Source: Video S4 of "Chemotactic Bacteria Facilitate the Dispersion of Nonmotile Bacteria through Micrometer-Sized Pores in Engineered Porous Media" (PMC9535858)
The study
The authors work with pollutant-degrading soil bacteria and ask how the presence of a swimming, chemotactic strain, Pseudomonas putida G7, bears on the movement of strains classed as nonmotile through micrometre-sized pores.

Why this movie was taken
It is the control with Mycobacterium gilvum VM552 alone, without P. putida G7. The device is PDMS on glass, with 19 parallel microchannels (each 20 µm wide, 35 µm high, 2.2 mm long) joining two wells. Bacteria were loaded in the inlet well and the chemoeffector GABA (100 mM) in the outlet well. Filmed with a colour camera on an inverted phase-contrast microscope, apparently in transmitted light with no fluorescent marker. Single panel; the frames show part of the array, but channels, walls and wells are not labelled. No scale bar or clock is printed; frame interval and duration are not stated for this movie, and many frames are repeats.

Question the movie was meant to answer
What movement, if any, do M. gilvum cells show in the microarray when no P. putida is present?

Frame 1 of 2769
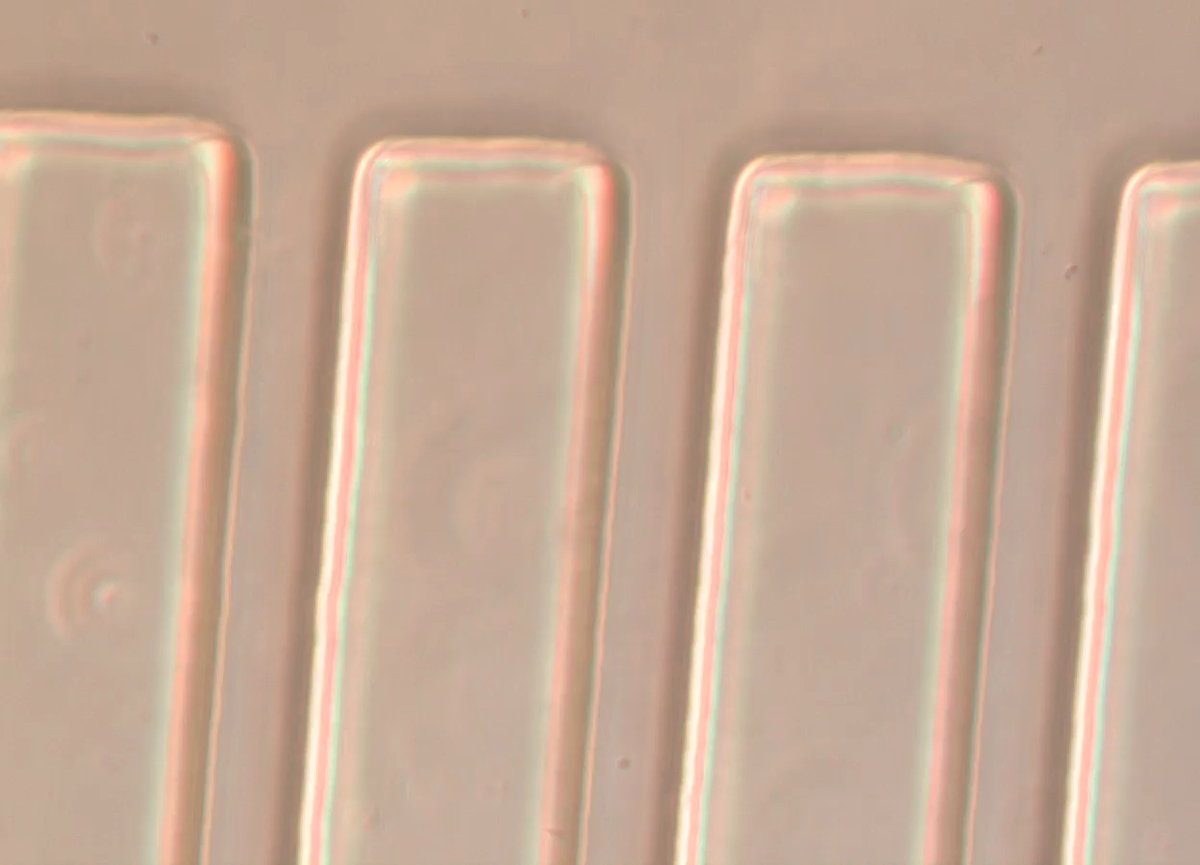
Mycobacterium gilvum VM552, a soil bacterium that degrades polycyclic aromatic hydrocarbons, is being tested alone in an artificial pore network. Mycobacteria have no flagella, and their waxy, mycolic-acid-rich envelope makes them prone to clump and stick to surfaces. A suspended cell should therefore only jiggle by Brownian motion, settle or be carried by liquid flow. Diffusion alone would take a micrometre-sized cell weeks or more to cover a 2.2 mm channel. GABA spreading from the outlet should set up a gradient that a chemotactic swimmer such as P. putida G7 could climb, but M. gilvum has no known means of swimming up it. The control asks how far these cells get without a swimmer nearby, so sustained travel here would have to be explained by drift or flow.

At the start, almost no cells occupy the pores. The narrow gaps between the round-ended blocks, probably PDMS walls, open into a shared space and are most likely the channels; whether that space is the inlet or outlet well is not shown. A few small dark specks, one near a channel mouth and another farther down a channel, are about the right size for single cells or small clumps, but could be debris. One still image cannot show whether they move.

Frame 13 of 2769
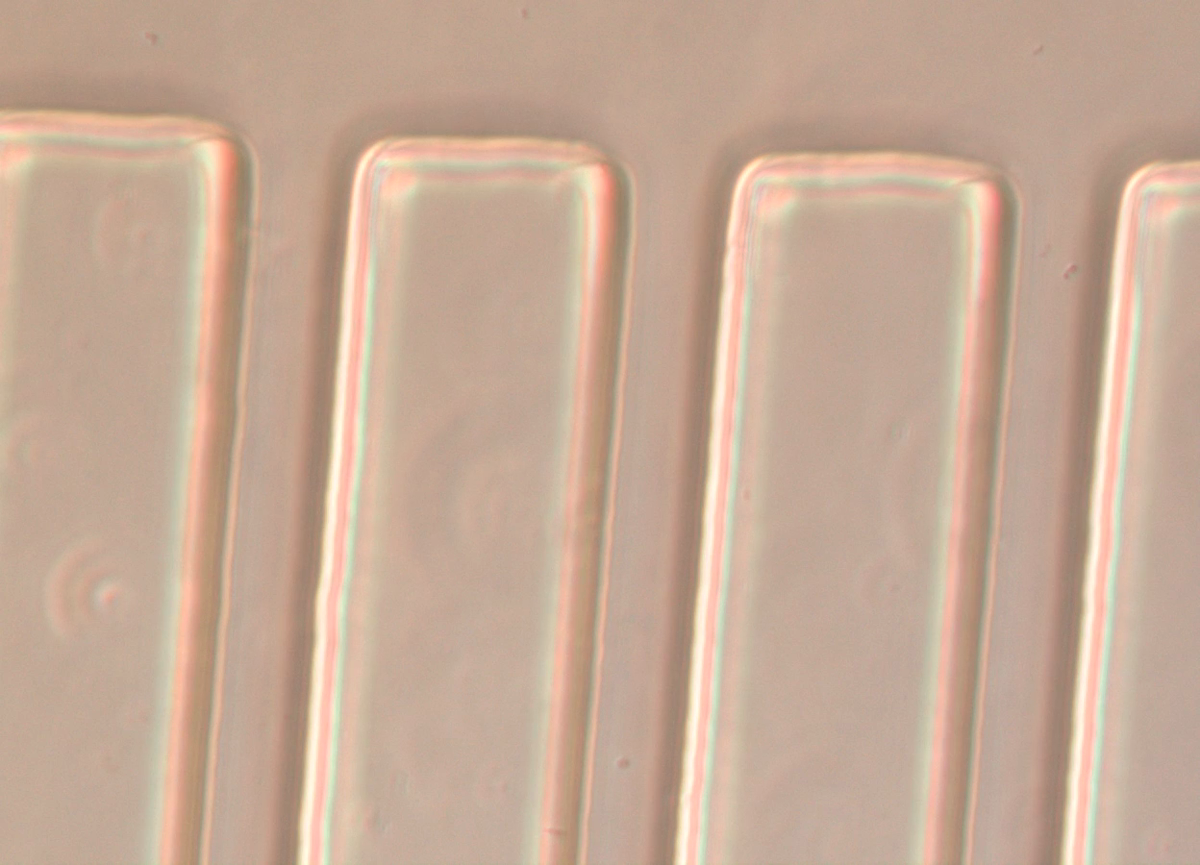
No cell movement is visible over this short interval. The small slanted rod in the open space and the specks near the channel mouth and farther down a channel all keep their positions, and no new cells enter the pores. Twelve frames are too few to tell free cells from attached ones: at an ordinary video rate they would span about half a second, in which a micrometre-sized cell near a surface might diffuse only a few tenths of a micrometre. The specks could therefore be suspended cells that have not yet wandered, cells held by their hydrophobic mycolic acids, or debris.

The stillness gives no sign of swimming, but it does not rule out slow liquid flow. The frame interval is unknown, so the elapsed time may simply be too short to show drift.

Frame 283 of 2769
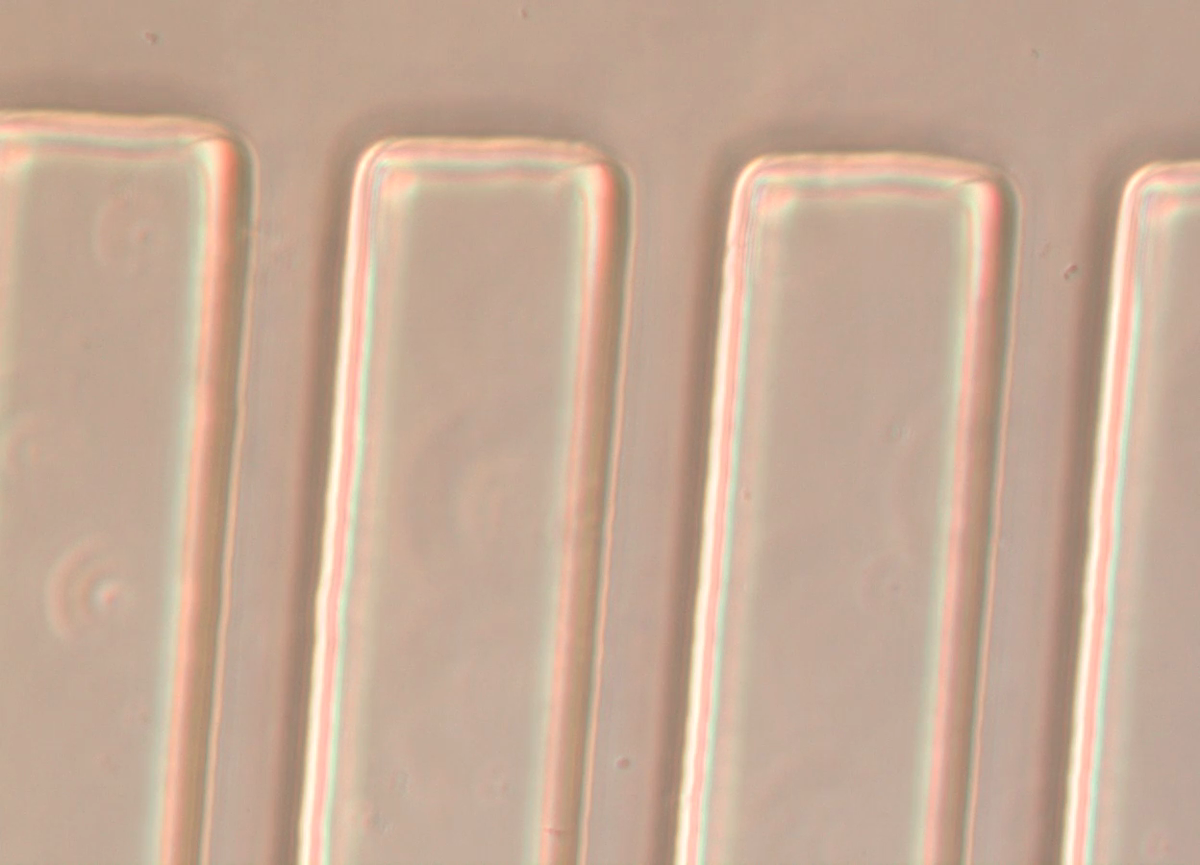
Liquid is probably creeping down at least one pore, because two faint bodies in it travel the same way. In the pore two along from the one with the mouth speck, a blurred spot in mid-pore and a small body close to one side wall each move about 5 to 6 µm deeper, judged against the 20 µm pore width. Neither makes a run or reverses for long, as passive particles in a slow stream would behave. Both are faint, so their identity as *M. gilvum* is unconfirmed.

In the shared space, a small rod turns repeatedly and looks shorter when it tips, while its centre wanders and ends only about a micrometre away. Brownian collisions rotate a small rod as well as displacing it, and its back-and-forth path shows that it is not fixed. The specks near the channel mouth and in the neighbouring pore hold their places, as attached cells or debris would. No new cell is seen entering a pore from the shared space.

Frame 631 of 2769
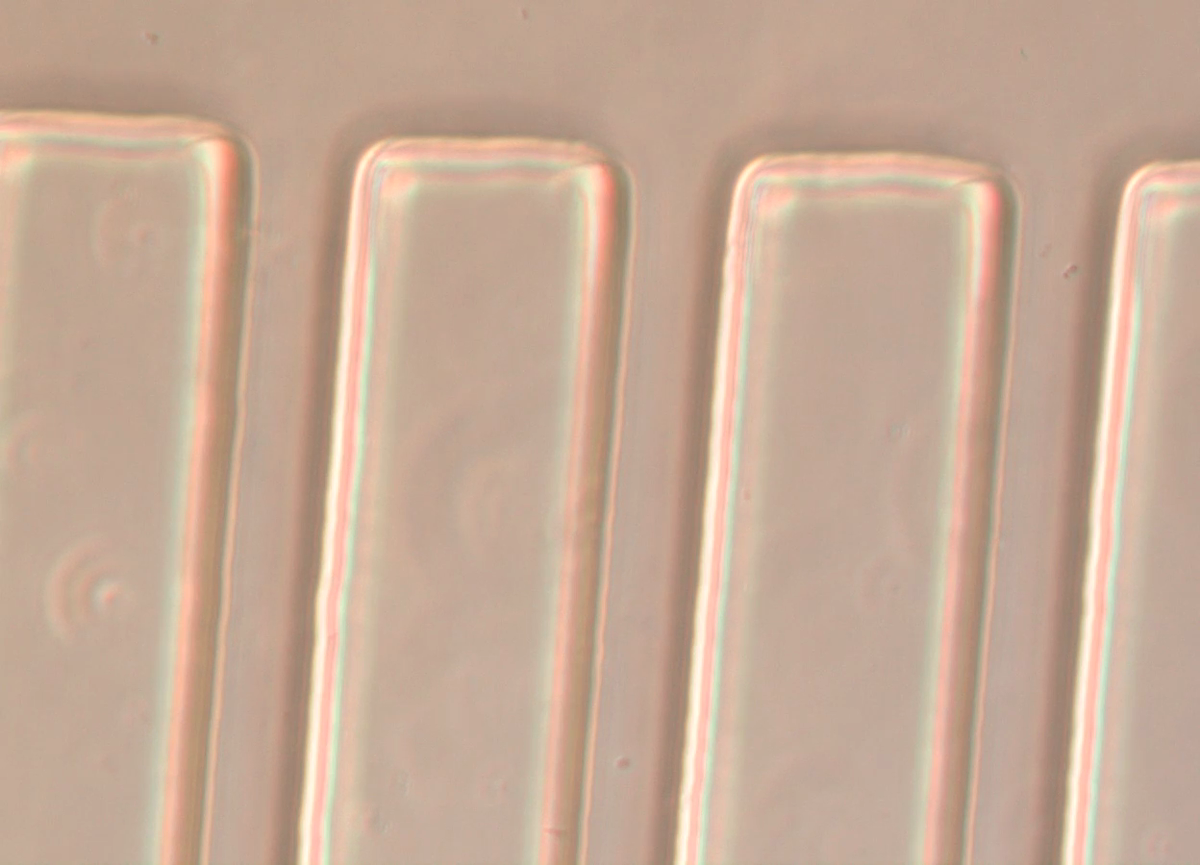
The two bodies in the far pore keep being carried deeper, which strengthens the case for slow flow through it. The blurred mid-pore spot travels about 11 µm and is just leaving the view, while the body beside the wall covers about 5 µm, judged against the 20 µm pore width. Liquid in a narrow channel moves fastest in the middle and is slowed at the walls, so this difference suits particles riding a stream.

The rod in the shared space is still wandering. It ends about 2.5 µm from its last position, again slanted, and its shift runs alongside the row of channel mouths rather than into a pore. Brownian motion near a surface accounts for this, and any flow in the wide shared space should be weaker than in the pores. Swimming at the tens of micrometres per second typical of *P. putida* would probably have carried it out of view. The specks near the channel mouth and in the neighbouring pore keep their places, consistent with attachment or debris. No cell is seen entering from the shared space.

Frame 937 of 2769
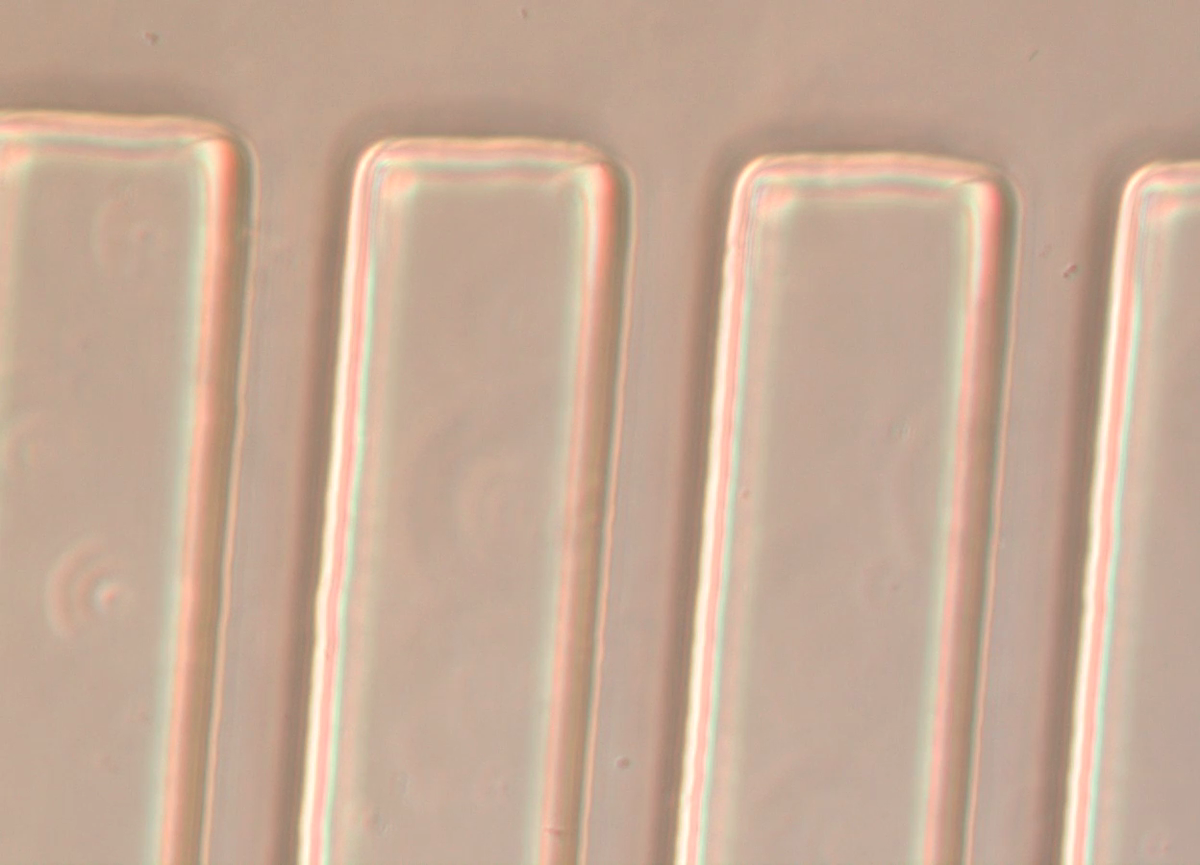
Slow flow still carries the body beside the far pore's wall, which ends about 4 µm deeper. A blurred newcomer also comes into view at the outer side of the shared space around frame 780 and creeps a micrometre or two toward the blocks, so cells or particles do reach this region.

The rod in the shared space makes no run. It swings from one slant to roughly the opposite one, and its centre ends about 2 µm back along the row of channel mouths. A swimmer would normally travel along its long axis, whereas this rod turns freely while covering little ground, as Brownian motion predicts. Its lack of clear progress does not argue against flow, because weak drift in the wide space can hide under diffusion.

The speck near the channel mouth stays in place, but around frame 770 one end shifts by a few tenths of a micrometre and stays there for a while. That looks like a held cell flexing or pivoting slightly, though loosely stuck debris could do the same. The speck in the neighbouring pore does not move. Nothing here suggests a response to GABA.

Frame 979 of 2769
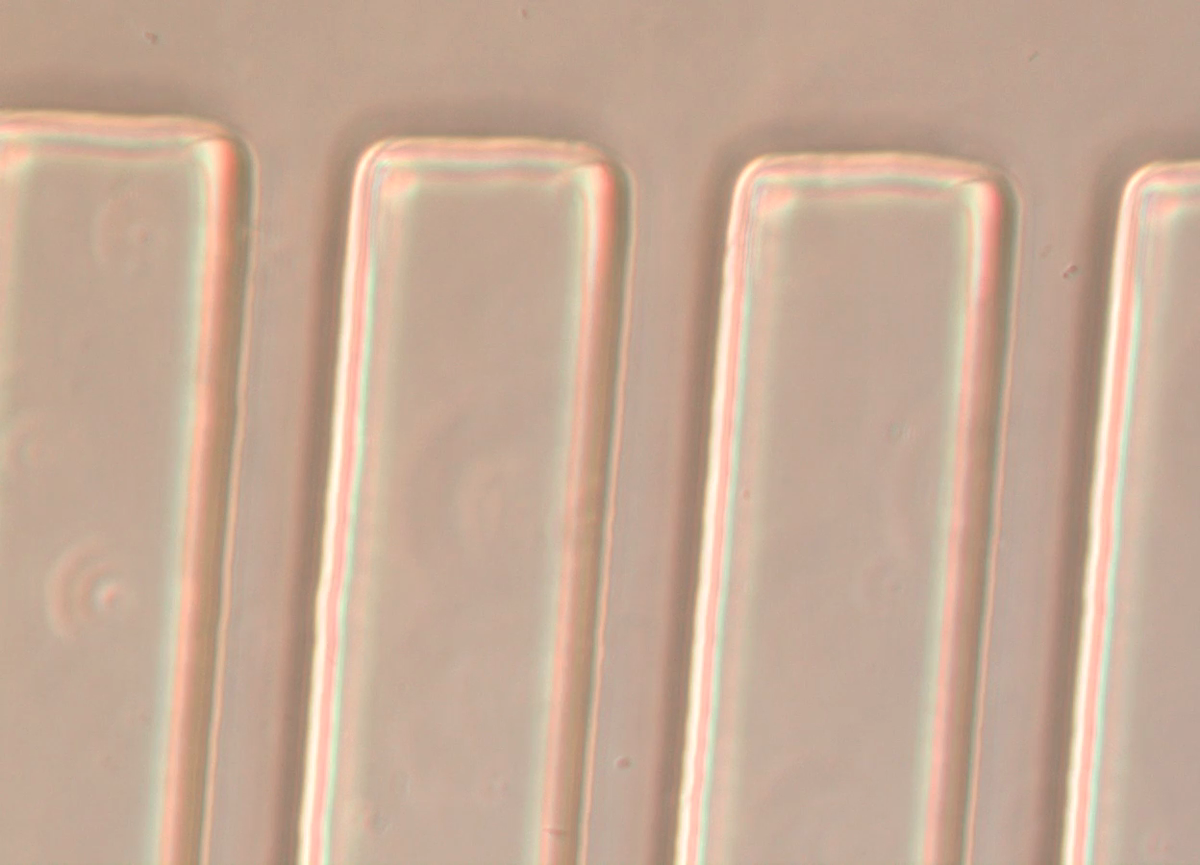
The body beside the far pore's wall moves about another micrometre deeper over these 42 frames, continuing the drift that suggests slow flow. No other clear change is visible.

The rod in the shared space ends within about 0.3 µm of where it began and keeps its slant, although its centre wanders slightly in between. It is therefore not rigidly stuck. Its earlier pace predicts a diffusive step of less than a micrometre here, so the small displacement needs no attachment, although weak contact with the glass is possible. The specks near the channel mouth and in the neighbouring pore stay in place, and no new cell enters a pore. A steady swimmer would have shifted much farther, so nothing here suggests a response to GABA. Whether these bodies are *M. gilvum* is still unconfirmed.

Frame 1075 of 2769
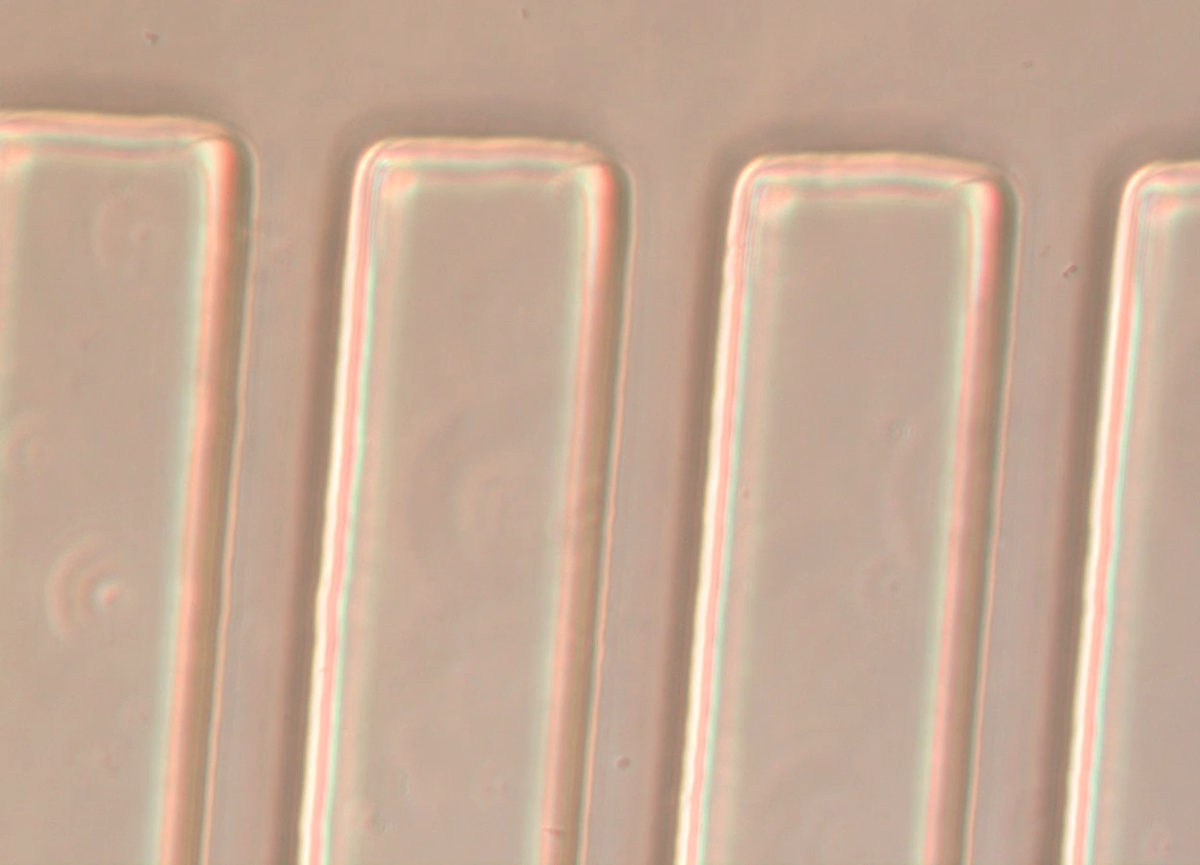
The rod in the shared space is being knocked about by Brownian motion. Its long axis swings from a slant to nearly parallel with the row of channel mouths, while its centre shifts about 2 µm, judged against the 20 µm pore width. Most of the step is toward the pores, but one step of this size is what diffusion alone would give, so it cannot count as a response to GABA.

The steadier movement is in the far pore, where the body beside the wall is carried nearly 2 µm deeper, the same direction as in every interval so far. The blurred newcomer in the shared space stays faint and moves only about a micrometre toward the blocks. The speck near the channel mouth, the faint speck that has been beside it since the start, and the one in the neighbouring pore have not moved. They are probably attached, so they would not follow a flow that carries looser particles.

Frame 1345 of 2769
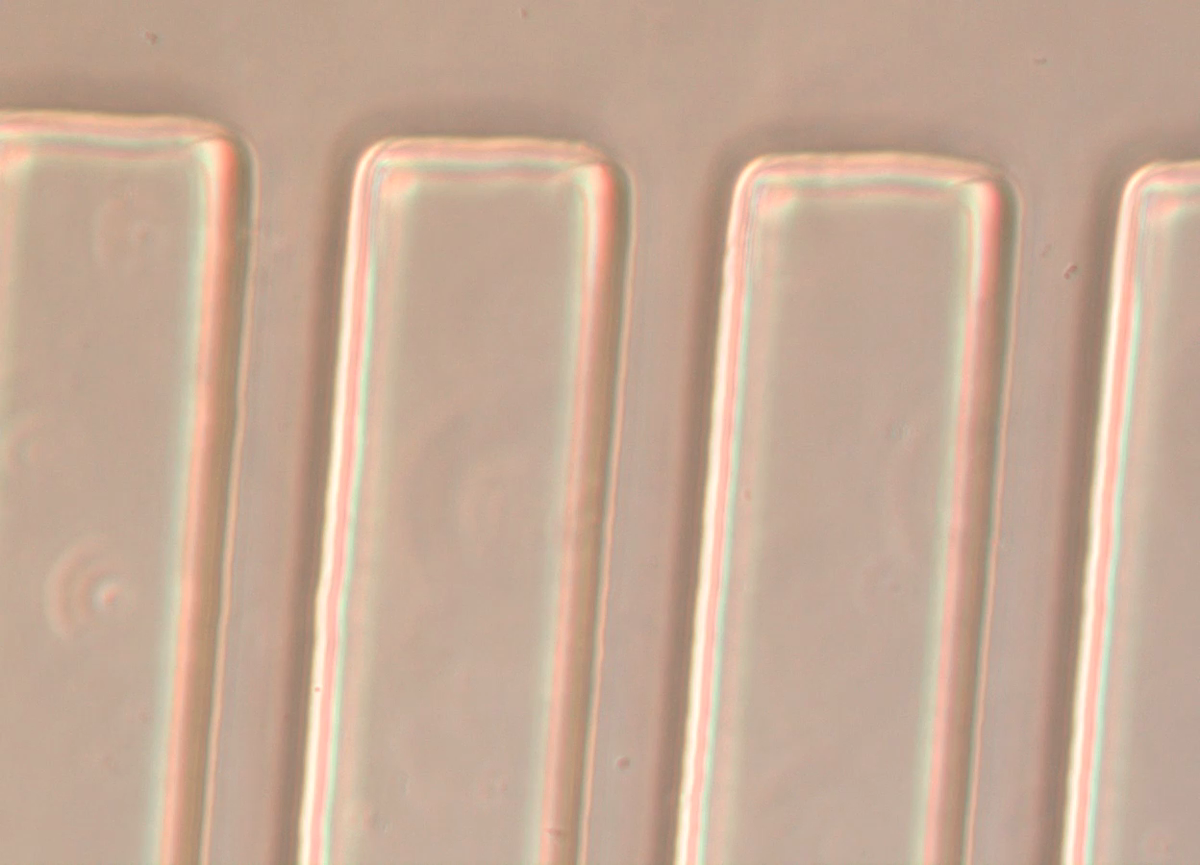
The rod in the shared space keeps wandering without entering a pore. It ends about 3 µm from its last position, judged against the 20 µm pore width, mostly along the row of channel mouths and slightly away from the pores. That reverses its earlier small step toward them, as expected if thermal jostling sets its direction over this scale.

Slow flow remains the best explanation for the rest of the movement. The body beside the far pore's wall is carried another 4 µm deeper, and the blurred body in the shared space moves about 2 to 3 µm toward the blocks. Two bodies in different places moving the same way argue for liquid carrying them rather than each cell steering itself. The paired specks near the channel mouth and the one in the neighbouring pore hold their places, as attached cells or debris would. No cell is seen entering from the shared space, and no swimming run occurs.

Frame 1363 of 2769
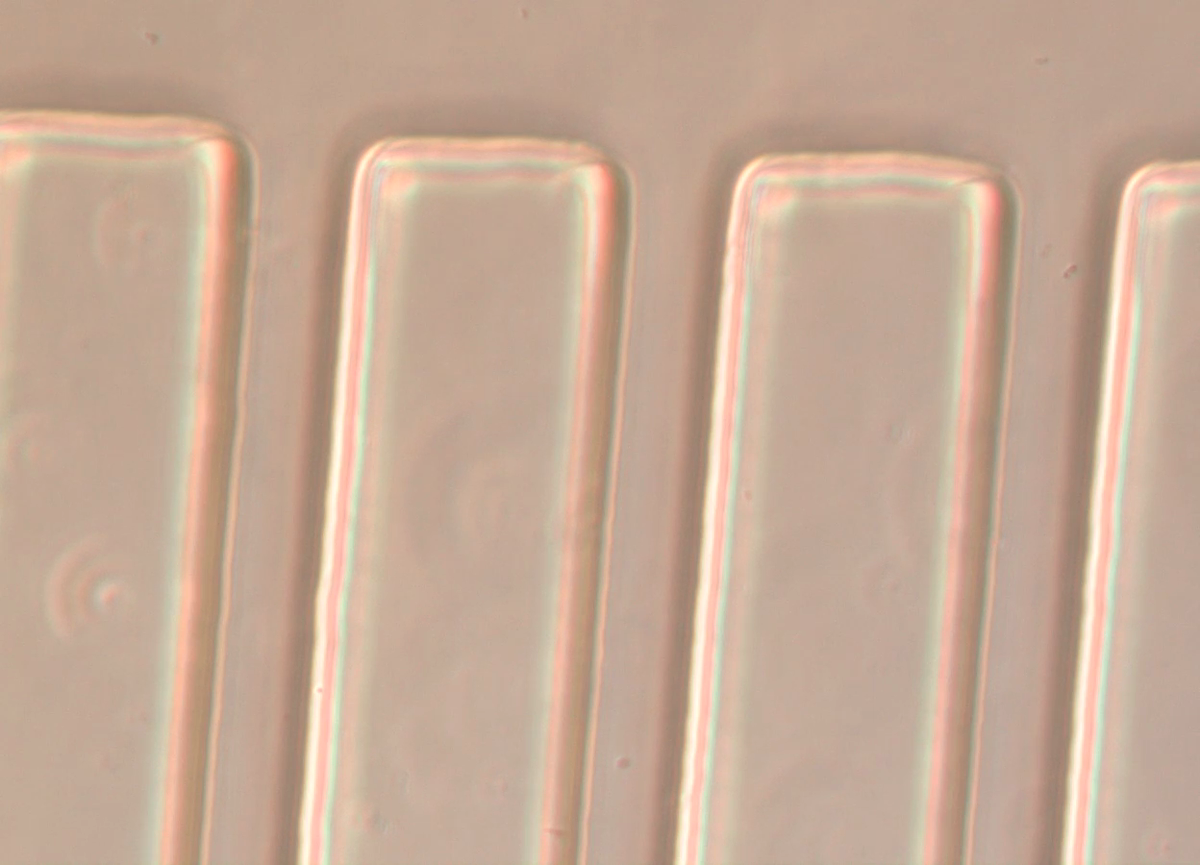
The system did not visibly change over these 18 frames. The probable cell wandering in the shared space keeps its position and tilt to within what can be resolved, and the paired specks near the channel mouth and the one deeper in the neighbouring pore stay fixed. No new cell enters a pore.

This stillness is roughly what slow diffusion predicts. Brownian displacement grows with the square root of time, so a rod that shifted 2 to 3 µm over the previous 270 frames should move only about half a micrometre here, close to the detection limit. Brief sticking to the glass would look the same, so the pause does not show that the cell has attached. The interval therefore adds no evidence of swimming, flow or a response to GABA, but with many repeated frames and unknown timing it is only a weak test.

